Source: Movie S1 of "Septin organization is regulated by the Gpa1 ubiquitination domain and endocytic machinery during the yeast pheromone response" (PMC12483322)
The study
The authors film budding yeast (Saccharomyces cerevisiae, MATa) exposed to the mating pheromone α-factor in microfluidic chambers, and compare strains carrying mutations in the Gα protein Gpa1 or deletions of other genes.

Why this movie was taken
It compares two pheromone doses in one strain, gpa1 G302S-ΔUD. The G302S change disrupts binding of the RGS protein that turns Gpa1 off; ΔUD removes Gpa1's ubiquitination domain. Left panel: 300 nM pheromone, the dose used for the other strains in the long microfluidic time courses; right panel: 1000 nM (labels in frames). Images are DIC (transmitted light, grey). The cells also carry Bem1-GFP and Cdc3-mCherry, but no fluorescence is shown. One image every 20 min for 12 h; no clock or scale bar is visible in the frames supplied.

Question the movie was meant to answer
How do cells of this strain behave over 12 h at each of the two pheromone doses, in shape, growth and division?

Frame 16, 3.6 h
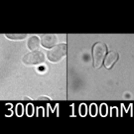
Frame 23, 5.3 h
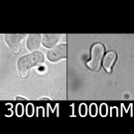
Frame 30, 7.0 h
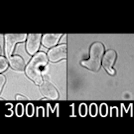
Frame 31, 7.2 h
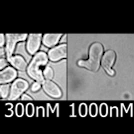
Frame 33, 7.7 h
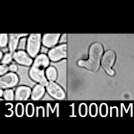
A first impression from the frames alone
Four cells at two doses switch from broad to narrow growth at about the same labelled time. Seen: until about 4.1-4.3 h the growing ends are broad. The lower 300 nM cell is a cylinder with a wide end and the 1000 nM mother's tip swells. By 4.8 h each has a much narrower outgrowth from one corner of that wide end. The 300 nM neighbour's end also narrows and the 1000 nM daughter makes a beak by 4.8 h. Notes treated these as separate redirections; the shared timing and shared broad-to-narrow change were not explained. Inference: a threefold dose difference hardly shifts the switch, so it may be set by time in pheromone, for example slow build-up of a Fus3-induced polarity or septin component, or septins confining Cdc42 until it escapes at an edge. A common change in medium or flow is another explanation. Repeated 1000 nM images make the cross-dose timing approximate.

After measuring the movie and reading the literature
Mating yeast redirect growth into narrower tips
Four yeast cells at two pheromone doses do send out narrower tips after about four hours, but the two clips cannot be put on one clock, both low-dose cells go on to bud while neither high-dose cell does, and second mating projections at about this time are already known.

The claim needs a common clock for the two doses, many cells, and the polarity and septin channels. None is available for this movie, so the timer idea cannot be tested properly here; what can be checked leans against it.

The shape change is real but small in number. All four named cells put out a narrower tip, and three could be measured: width behind the tip falls by about 25-40%. The history is not simply blunt then narrow. The 1000 nM mother first made a projection narrower than its body, which swelled before the side finger appeared, and the 300 nM lower cell was tapered before it became a cylinder. Among five 300 nM cells in view, two narrow, one stays blunt and two cannot be judged.

The matched timing is doubtful. The file has 36 distinct images at 300 nM and 31 at 1000 nM. Change after the extra holds averages 0.93 of its surroundings, while skipping an image on purpose gives a median of 1.27; four random skips would average so low in 0.2% of draws. The 1000 nM clip therefore seems to be slower playback of fewer images. At the published 20 min interval outgrowth starts at about 3.3-4.0 h there and 4.3-4.7 h at 300 nM. A 24 min interval would restore the match.

The fates also part. Both followed 300 nM cells bud soon after, one at 5.7-6.0 h and one by f29; neither 1000 nM cell buds, and both add projections. The paper says the strain returns to division at 300 nM and keeps projecting at 1 µM. Its septin profile is nearly the same at both doses, but that is a time average.

In the companion movie both outlined wild-type cells redirect at about 280-340 min. This supports redirection, but one of them leaves a narrow tip for a broad end, the opposite width change. The two gpa1 G302S cells form no narrow tip. Redirection thus repeats; narrowing does not.

Sequential projections are known, with second shmoos at about 300-400 min, and dose-dependent broad and second projections. What remains is narrowing within three measured cells of one strain.

Verdict: partly confirmed observation; unsupported timer. Most likely this is ordinary redirection of mating growth, continuing into budding at the lower dose. The cause of the narrowing is untested.

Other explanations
1. Dose-independent timer (about 7%). For: 4 of 4 onsets within about 1.4 h. Against: by image count both 1000 nM cells lead both 300 nM cells; fates differ; 1 visible 300 nM cell does not switch. The needed test (raw time stamps, many cells) cannot be run here.
2. Two unlike events that look alike: bud-directed growth at 300 nM, second shmoos at 1000 nM (about 30%, overlapping the best explanation). For: bud about 1-1.3 h after the lobe. Against: the early 300 nM lobe tapers like a projection before a neck forms.
3. Septin confinement with escape at an edge (about 25% as contributor; untested in these cells). For: Cdc3 flanks the cap in this strain on average at both doses. Against: in the wild-type yellow cell Bem1 and Cdc3 overlap at about 280-300 min while the patch moves.
4. Shared medium or flow change (about 5%; no flow record). Against: image counts differ between panels.
5. Focus artefact (under 5% for the outgrowths; it does affect widths). Against: the outgrowths persist and lengthen over many images.

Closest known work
Nearest: PMC9767377 (passages opened). α-factor time-lapse; shmoos stop extending at about 210-230 min; first and second shmoos at about 150-270 and 300-400 min; Ste50 leaves the first for the second. Same: timed sequential projections. Differs: strain, µM doses, no width time course seen.
PMC2586657 (passages opened): broad bending projections at 5-40 nM, second projections above 50 nM, narrow ones at the highest doses; sst2Δ and receptor-tail mutants make broad projections and no multiple ones at high dose. Differs: gradients, views every two hours, no within-cell narrowing.
PMC2543107 (passages opened): roughly dose-independent rate of Fus3 phosphorylation; a lead for a timer, no matching morphology.
PMC5546706 (passages opened): elongated versus shmoo fates by dose.
PMC3730058 (search abstract only): septins inhibit Cdc42 at bud emergence.
Left as new: only the within-cell narrowing in gpa1 G302S-ΔUD at two doses, 3 cells measured.

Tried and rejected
Label time as acquisition time: rejected. Dropped images: not supported, though single skips overlap the holds. Bead-referenced finger-tip tracking: weak, bead at the frame edge. First width script crashed and picked interior edges; a check replaced it and still failed on several frames. Footprint area: growth only, not tip shape. My first draft said other 300 nM cells stayed blunt; a check supports this for only one, the others being cropped. It also used Movie S2 as a repeat of the switch; a check shows redirection but not broad-to-narrow.

